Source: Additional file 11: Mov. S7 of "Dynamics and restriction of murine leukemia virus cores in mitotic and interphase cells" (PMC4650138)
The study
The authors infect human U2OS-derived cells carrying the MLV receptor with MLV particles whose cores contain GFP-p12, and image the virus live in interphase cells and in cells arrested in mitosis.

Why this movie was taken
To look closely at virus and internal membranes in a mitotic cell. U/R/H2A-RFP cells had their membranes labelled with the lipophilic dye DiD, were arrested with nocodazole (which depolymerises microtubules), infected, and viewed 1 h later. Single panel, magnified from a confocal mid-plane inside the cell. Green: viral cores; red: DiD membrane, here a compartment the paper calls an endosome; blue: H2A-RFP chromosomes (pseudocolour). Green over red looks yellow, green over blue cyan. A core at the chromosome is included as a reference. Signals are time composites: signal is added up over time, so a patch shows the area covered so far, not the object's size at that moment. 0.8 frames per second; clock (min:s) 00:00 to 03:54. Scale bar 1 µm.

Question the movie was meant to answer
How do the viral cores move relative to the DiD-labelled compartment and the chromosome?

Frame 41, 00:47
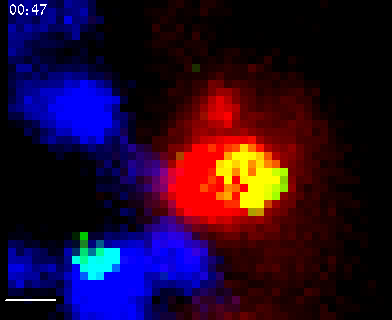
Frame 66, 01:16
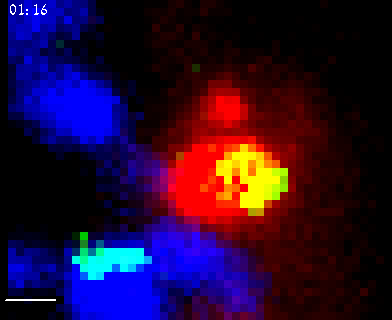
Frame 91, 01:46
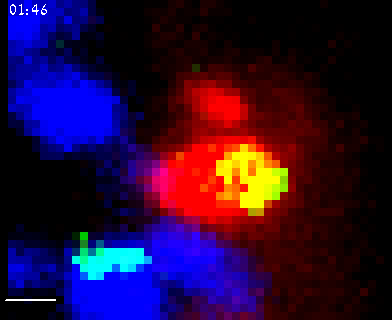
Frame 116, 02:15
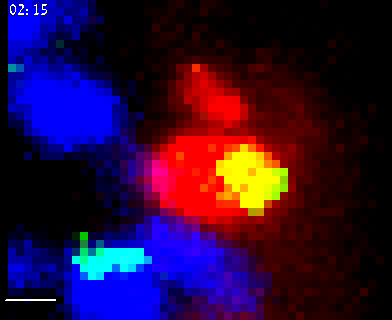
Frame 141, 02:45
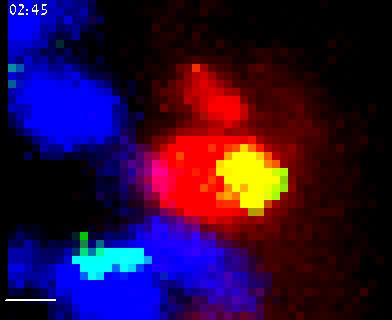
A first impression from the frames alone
A docked core runs along its chromosome, pauses, returns unseen and runs again by more than the chromatin visibly shifts. Seen: GFP-p12 lengthens in order along the edge from about 00:30 to 01:07, to a trail about 1.5 µm long. It covers no new ground for about 100 s, reappears about 0.8 µm back at 02:46, then advances again in steps until about 03:51. On the first run the body of the chromosome spreads only about 0.5 µm the same way. On the last stretch the ground already carries H2A-RFP, which barely changes. Known: p12 tethers cores to mitotic chromatin, and docked cores elsewhere looked motionless for up to about 150 s (PMC3531515). Inference: the core may release and rebind at successive chromatin sites (one-dimensional exploration), or swing on a long flexible tether. A second core or out-of-focus rotation could mimic this.

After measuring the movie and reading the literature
Virus core's run is mostly its chromosome moving
One virus core stuck to a mitotic chromosome leaves a trail as if it ran along it, but nearby chromosome material shifts the same way by a similar distance, so most of the run is probably the chromosome carrying the core, with a small leftover motion that this movie cannot explain.

What the movie cannot do comes first. The deciding test, tracking the core against chromosome landmarks in the raw stack, cannot be run on a running-maximum composite (no channel ever drops). This is one core, and of its two advances only the first can be compared with chromatin at all.

A murine leukemia virus core is tethered to mitotic chromatin by p12. The first reader saw it run along its chromosome, pause, return unseen and run again. The trail is real: green fills in order at frames 27-58, adds almost nothing for 80-100 s, then fills a line one pixel higher at frames 139-198. Pause and return are inferred, because a saturated trail hides motion within it.

On the first advance the chromatin moves too. The core's front travels 0.69 µm; H2A fronts travel 0.84-0.99 µm in the adjoining lobe and 0.44 µm on the core's own lower body. Fits give 4.5 pixels for the core, 4.5-5.5 for the lobe and 3.5 for the lower body, with zero for the DiD compartment. Most of the run is therefore matched by neighbouring chromatin and is not stage drift.

The match is not perfect, and the residual counts against me. When I simulated one rigid body carrying core and H2A, a one-pixel excess of the core over its own body never appeared in 60 runs at each of three displacements. The core's front also leads the H2A fronts by 8-11 frames, which rigid runs gave only 2-15% of the time; adding core motion did not make that lead more common. The chromatin is non-rigid, since lobe and body differ by 1-2 pixels, so rotation or shear could supply the residual. I did not simulate that, and the H2A directly under the core is too saturated to say.

Later events are weaker. H2A shifts left during the gap, the chromosome's upper edge rises 1.1 pixels as the core reappears one row higher, and H2A gain between chromosomes sweeps right during the second advance (r = 0.88, two one-way trends). The core's own chromatin shows no measurable rightward shift then, on ground already filled.

In two uncomposited movies, six docked cores mostly follow local chromatin (median difference 0.06-0.16 µm; one unverified 0.66 µm excursion).

The paper's caption already calls this core's motion 'restricted', and docked cores elsewhere are reported as immobile. I favour carriage by non-rigid chromatin (about 65%), then carriage plus a small swing (20%). Sliding or rebinding (7%) is untested.

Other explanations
1. Chromatin carriage plus a small real core motion (0.1-0.3 µm) on a flexible chromatin loop: about 20%. For: the 1 px fit difference, which a rigid model never gave, and the lead in time. Against: the adjoining lobe moves as far as the core or farther.
2. Core releases and rebinds, or slides along chromatin: about 7%. For: same residual, same lead. Against: most of the displacement is matched by H2A; no sustained run in 6 docked cores elsewhere. Not separable from rival 1 here.
3. Two cores, or one coming into focus, for the 02:46 line: about 6%. The orderly filling fits one object, but a composite cannot exclude two.
4. Whole-field or stage drift: about 2%. The DiD compartment fits zero in the first advance. It may contribute at frames 72-108, when chromosomes and DiD bodies all move left.

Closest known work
Nearest opened: PMC3531515 (passages): GFP-p12 complexes dock to mitotic chromosomes and are motionless in kymographs; p12 mutants fail to bind or bind briefly. Same virus label and H2A-RFP cells. Left as new: at most an unexplained 0.1-0.3 µm of core motion relative to part of the chromatin, in one core.
PMC4650138 (source, passages): stable docking without microtubules, and the 'restricted movement' caption.
PMC6021111 (opened only to search mobility terms, no match; abstract): p12 tethers the capsid-containing complex directly to nucleosomes.
PMC6116279 (abstract opening only): same tether.
PMC12125541 (abstract opening only): foamy virus Gag and chromatin in mitosis; other virus.
Searches showed no report of cores sliding on mitotic chromosomes; they cover open titles and abstracts only.

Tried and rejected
- Strict rigid carriage of core and all chromatin: simulated and disfavoured. A rotating or shearing body was not simulated.
- My earlier match of core and H2A 'at the core's own rows' (4.5 px each) used columns 16-34, mostly the adjoining lobe to the right, not the chromatin under the core. I now treat it as lobe evidence only; columns 16-24 of those rows fit 1.5 px and are partly saturated.
- Swept-translation fits over seven windows: windows after frame 62 are largely blind to rightward motion. The whole column (rows 30-40) fits 2.5 px at frames 26-62, below the core.
- Fit test: true 0, 2, 4, 6 px gave 0-1, 0.5-1.5, 1.5-3.5, 3.5-6.5 px. It underestimates, but in the rigid simulation it does so about equally for core and H2A, so this does not explain the 1 px difference.
- Automatic spot linking in the other movies picked up clock digits and scale bars; replaced by hand-chosen cores.
- Searches on chromosome motion without microtubules found nothing comparable.

